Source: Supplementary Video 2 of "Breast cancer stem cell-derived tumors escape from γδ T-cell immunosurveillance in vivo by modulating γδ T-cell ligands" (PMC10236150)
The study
The authors expand γδ T cells from healthy donors' blood and test how they migrate towards, recognise and kill breast cancer stem cells (line BCSC5) in culture and after these cells are grown as tumors in the mammary fat pad of immunodeficient mice.

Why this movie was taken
It belongs to a test of γδ T cells lentivirally transduced to express MMP14, a membrane-anchored protease that can cleave matrix proteins; Supplementary Video 1 is the counterpart with untransduced cells. T cells labelled with CMFDA (green) were plated on a live, unfixed 350 µm vibratome slice of a BCSC5 xenograft tumor. EpCAM staining (blue) marks tumor cell regions; fibronectin staining (red) marks the stromal matrix. Single panel, Z-projection of confocal images (nine planes over 63 µm), about 30 s between frames; the printed clock runs from 0 to about 24 min 27 s. Scale bar 50 µm.

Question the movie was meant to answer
How do MMP14-expressing γδ T cells move and where are they located in the tumor cell regions and the fibronectin-rich stroma?

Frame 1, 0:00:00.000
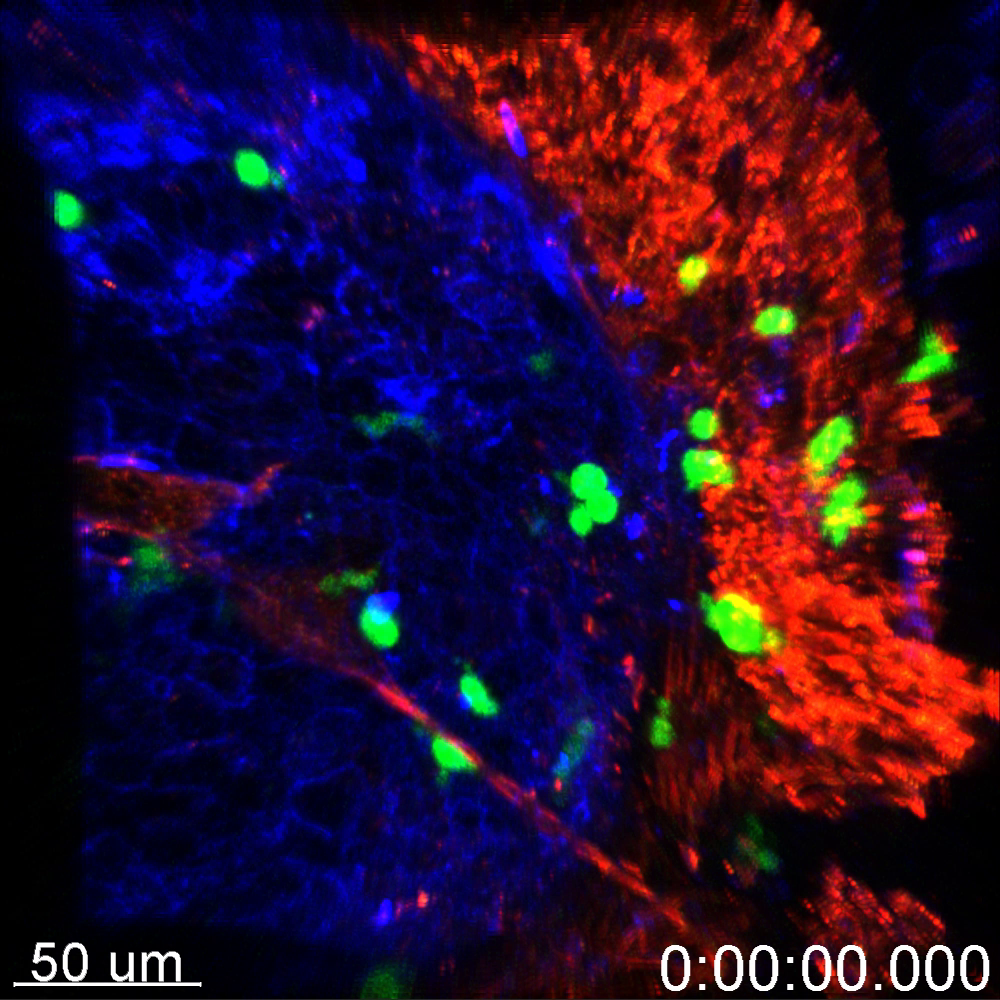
This slice of breast cancer xenograft keeps two compartments that an infiltrating T cell must negotiate. One is a nest of human tumor cells, their packed borders outlined by EpCAM. The other is stroma, presumably built largely by mouse host cells, where fibronectin forms a dense, fibrous mass against the nest and a thin septum running into it. In other tumors, T cells crawl by amoeboid movement, squeezing through gaps, and dense matrix can hold them at the nest's edge. These γδ T cells were transduced with MMP14, which could loosen such matrix at the cell surface; the movie tests where they go and how they move, though neither the protease nor matrix cleavage is labelled.

At the outset the CMFDA-labelled T cells already occupy both compartments. Several overlap the stroma or sit at its border with the nest, while others lie in the EpCAM region, including a tight group of three and a few beside the septum. Many are rounded, about 10 µm across; others are elongated, a shape that suggests crawling but does not prove it. Because the T cells were plated on top, these positions partly reflect where they landed and entered before filming, and the 63 µm projection can superimpose cells on matrix at another depth.

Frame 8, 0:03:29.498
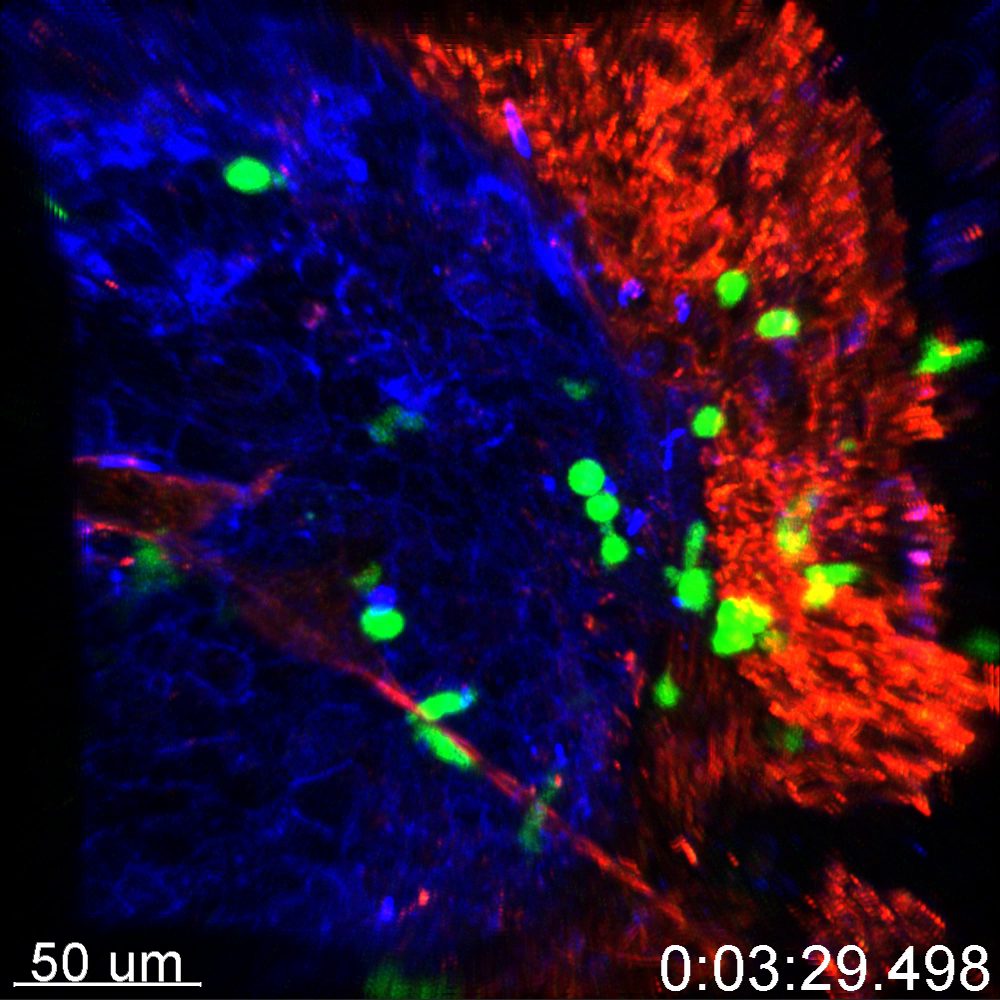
The γδ T cells are actively crawling, along matrix boundaries and also across dense stroma. One at the stroma–nest border stretches out and slides roughly 20 µm along the fibronectin edge in 3.5 minutes, about 6 µm/min, meeting a cell that has emerged from the clump farther along. That speed and repeated lengthening and rounding fit amoeboid migration, probably driven by actin protrusion and myosin contraction. Over the dense fibronectin, one cell becomes long, thin and dimmer, perhaps squeezing deeper, yet travels about 23 µm; its neighbour, briefly seen as two bodies, covers about 20 µm. Dense matrix therefore does not hold these cells back.

Inside the nest, a T cell overlapping a small EpCAM-positive body rounds up, then stretches against the septum, and a dim, probably deeper cell moves to overlap it. The three-cell group opens into a chain as its lower members shift. Several rounded cells in both compartments barely move, so motility varies from cell to cell.

In the stroma an EpCAM-positive body without CMFDA travels about 34 µm, some 10 µm/min, so it is probably a crawling host leukocyte rather than debris. The fibronectin shows no obvious gaps behind the crawlers; any MMP14 cleavage remains unresolved.

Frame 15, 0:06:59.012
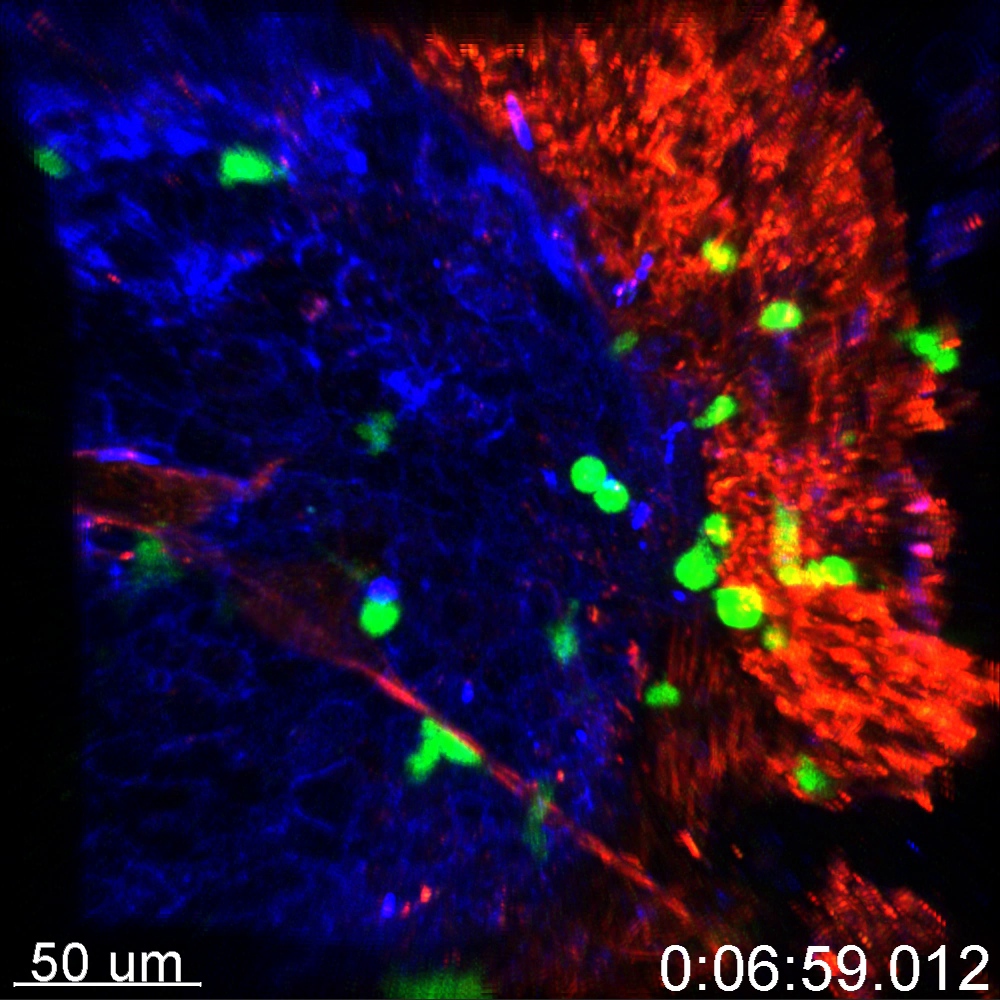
The γδ T cells now move between compartments as well as along their edges. One leaves the three-cell chain, becomes irregular and dimmer, and travels roughly 30 µm through the EpCAM nest, over 8 µm/min, probably squeezing deeper between tumor cells. Its two former neighbours barely move, so one stretch of nest permits both crawling and arrest. Higher up, a dim nest cell crawls about 17 µm to the nest's edge and stops against the stroma.

At the stroma border, a cell separates from the cluster and overlaps the fibronectin edge, while another sits round for minutes, then elongates into it within about 30 s. Deeper in the stroma one T cell pauses and then moves again, while its neighbour stays put. Such stop-and-go fits intermittent polarisation of the actin cortex.

At the septum, the T cell on one side leaves behind the EpCAM-positive body it had overlapped, rounds up over the fibronectin, and within about a minute bulges on the other side with a narrow neck trailing across the strand. That neck suggests a tight gap, but the projection cannot tell passing through from passing over. The septum remains continuous, so squeezing or small-scale MMP14 cleavage are both possible. Another T cell stays beside a larger EpCAM-bright body, but no killing is evident.

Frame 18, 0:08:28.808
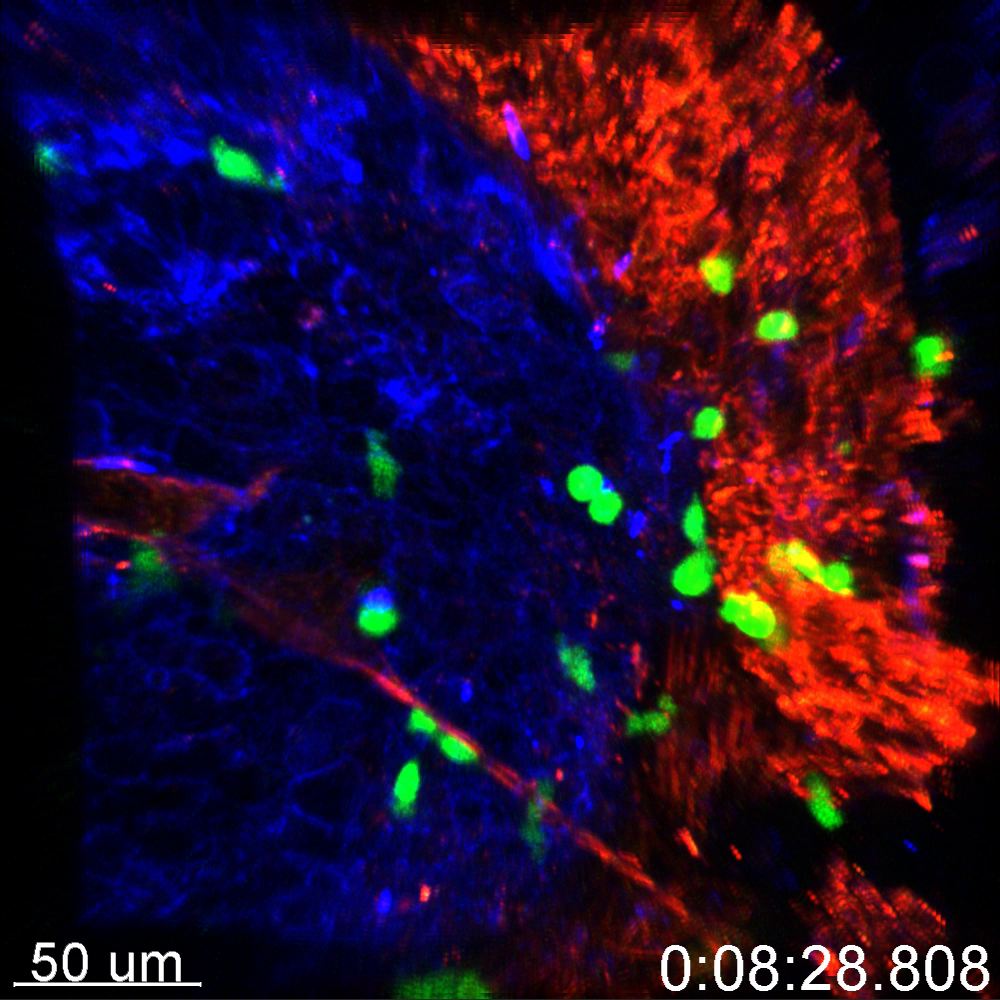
The γδ T cells keep exchanging between matrix contact and tumor nest, and a step onto fibronectin is not a commitment. At the septum, the branched T-cell mass resolves: one cell, probably the one that crossed, pulls away, elongates and crawls about 8 µm into the EpCAM region, while two bodies stay against the strand. At the stroma border, the T cell that had overlapped the fibronectin edge slips back to the nest side within 90 s, becoming spindle-shaped; it may have been probing for a passage or merely gliding past.

Inside the stroma, the long, dim T cell shortens and draws up to its neighbour, brightening, which fits rear contraction and perhaps a return toward shallower depth. Another border cell stretches into two lobes over fibronectin, although two overlapping cells could look alike.

Two dim cells in the nest advance at about 4 µm/min beyond the tissue drift, while the paired round cells remain arrested, so EpCAM-rich tissue permits migration without enforcing it. Fibronectin shows no lasting track that would indicate MMP14 cleavage.

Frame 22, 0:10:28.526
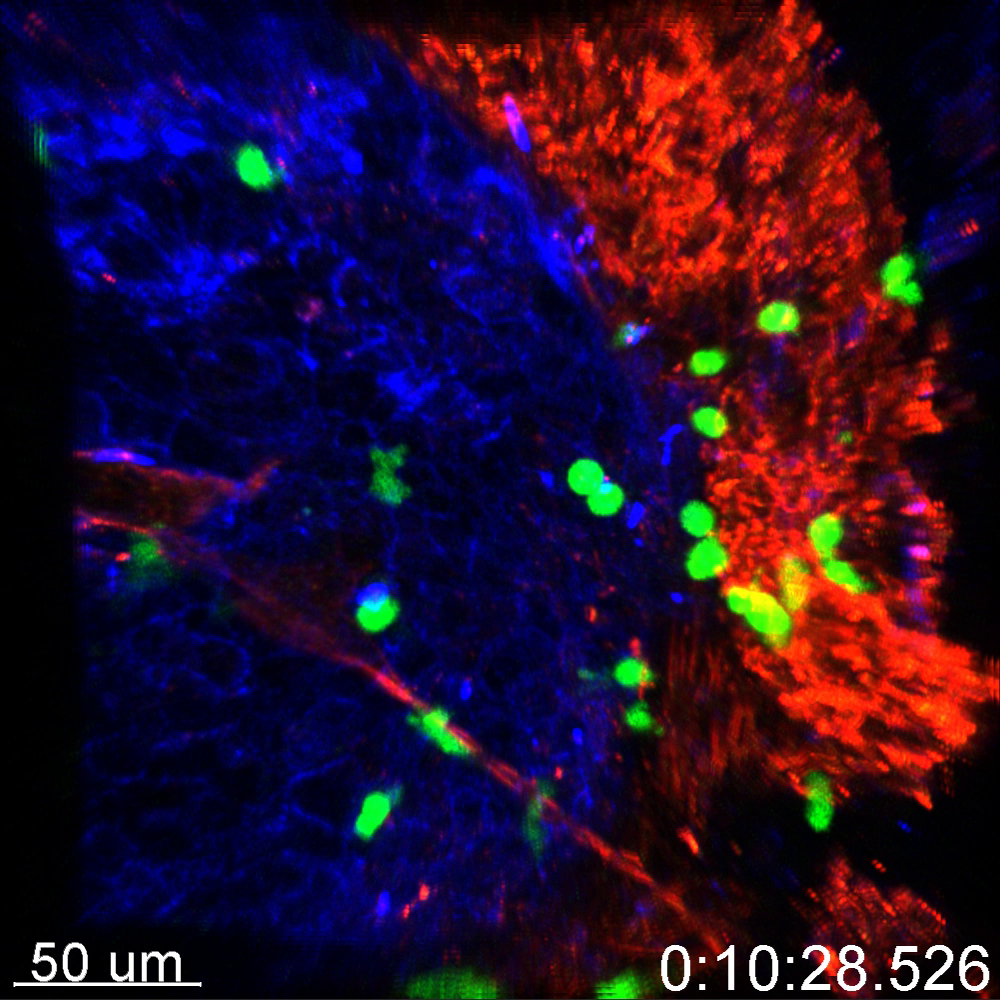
The γδ T cells show the amoeboid cycle more clearly now. Below the septum, a nest cell pauses, sends a protrusion away from the strand, then pulls its body about 8 µm forward within 30 s, trailing a short tail, as front protrusion followed by rear contraction would do. Another dim nest cell branches, advances about 14 µm toward the stroma and rounds up brighter, perhaps at shallower depth, leaving a faint trailing remnant.

Over the stroma, one T cell backs up slightly, then covers nearly 30 µm in a minute and stops near the border. Its compact shape at that speed suggests it met little resistance, perhaps crawling or drifting over the surface rather than cutting through matrix. A dim cell lengthens within the fibronectin as neighbouring bodies separate from it.

The spindle-shaped border cell rounds beside its neighbour. The two bodies at the septum now form one continuous mass, so they may have been one constricted cell. The nest pair stays arrested.

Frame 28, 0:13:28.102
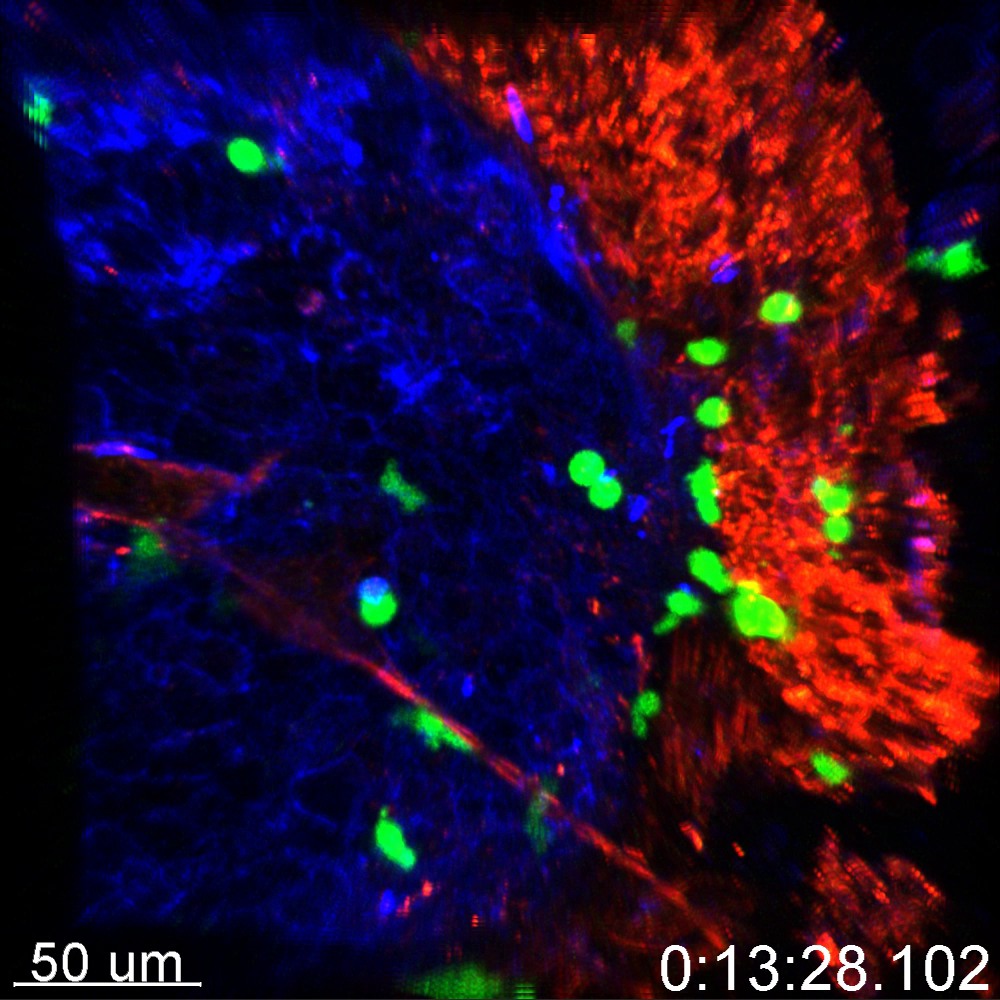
The γδ T cells are now most active at the stroma–nest interface, where fibronectin seems to act as a surface to probe and follow. Two round border cells repolarise. The upper sends a protrusion over the fibronectin, then flattens into a roughly 17 µm body along its edge. The lower overlaps the matrix for about a minute, withdraws, and glides toward the border cluster. That reversal suggests local resistance or weak adhesion, although its depth is unresolved.

Below them, a nest cell branches for about a minute, then commits and crawls 20 µm toward the same cluster with a trailing tail. Perhaps a chemokine draws it, or simply an open path. In the stroma, the dim elongated cell fades from view, perhaps moving deeper or behind the cluster. At the far stromal margin a T cell crawls outward, so migration is not uniformly nestward.

The nest pair stays arrested, and the fibronectin shows no cleared track.

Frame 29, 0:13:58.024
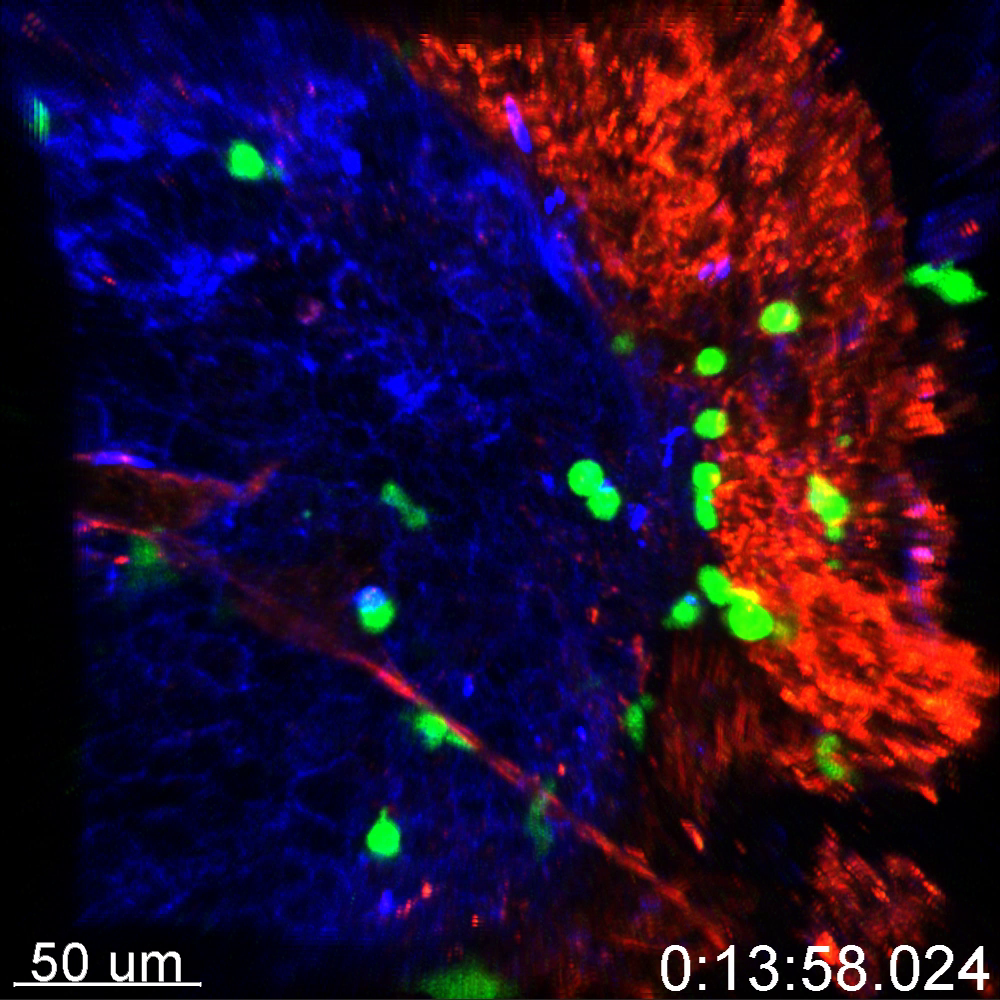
The γδ T cells are mostly finishing steps and reshaping in place, the contraction and rounding phase of amoeboid movement. The nest cell that crawled toward the border cluster has pulled in its tail and stopped, now compact beside an EpCAM-positive spot. Another, below the septum, draws an elongated body into a pear shape with one thin process, either a retracting tail or a new probe. A small tissue shift moves many cells together, so that displacement is not migration.

At the fibronectin edge, the 17 µm body I read as one flattened cell now shows a round and a narrow lobe. It may instead be two T cells in contact, or one cell constricted at the middle.

Within the stroma, one cell lengthens as its neighbour shrinks to a small lobe, probably sliding beneath it. The outer-margin cell keeps crawling, while the nest pair stays put. Fibronectin shows no new gap, so MMP14 activity remains unproven.

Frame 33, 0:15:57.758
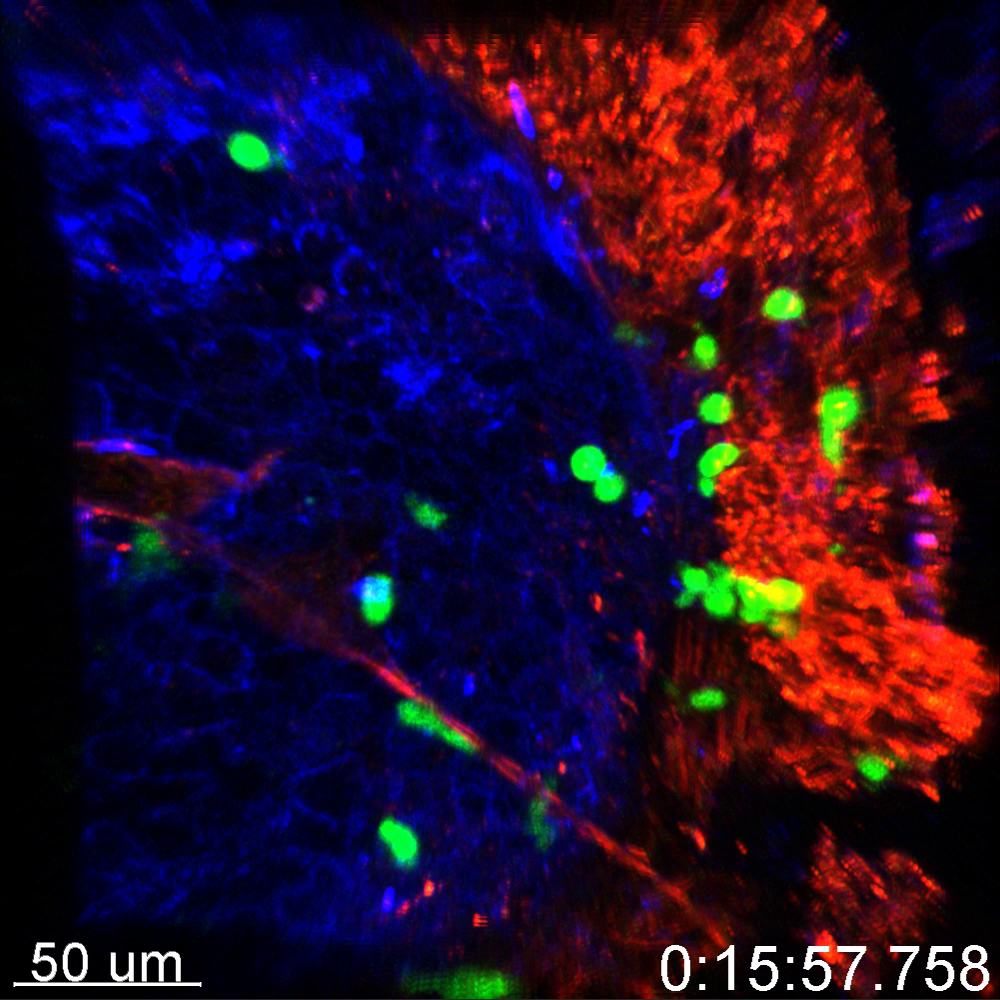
The γδ T cells resume crawling, and several now go into or along the stroma. One at the nest's lower edge crosses onto the looser fibronectin strands, covering nearly 20 µm in two minutes, so this border is passable where matrix is sparse. Within the dense stroma, another rounds up, elongates, then moves about 20 µm beyond the general tissue drift, with a broad front and narrow tail. That fits front protrusion pulling a contractile rear through existing gaps, although its overlapping neighbour could be part of the tail.

At the border cluster, the recently arrived nest cell makes contact while another member spreads over fibronectin. Above it, the two-lobed body keeps its upper lobe bent over the matrix as its lower lobe shrinks, so one cell or two remains open. The septum cell stretches into a spindle along the fibronectin, suggesting contact guidance. The outer-margin cell disappears, leaving either the field or the imaged depth. The nest pair stays arrested, and no matrix opening reveals MMP14 cleavage.

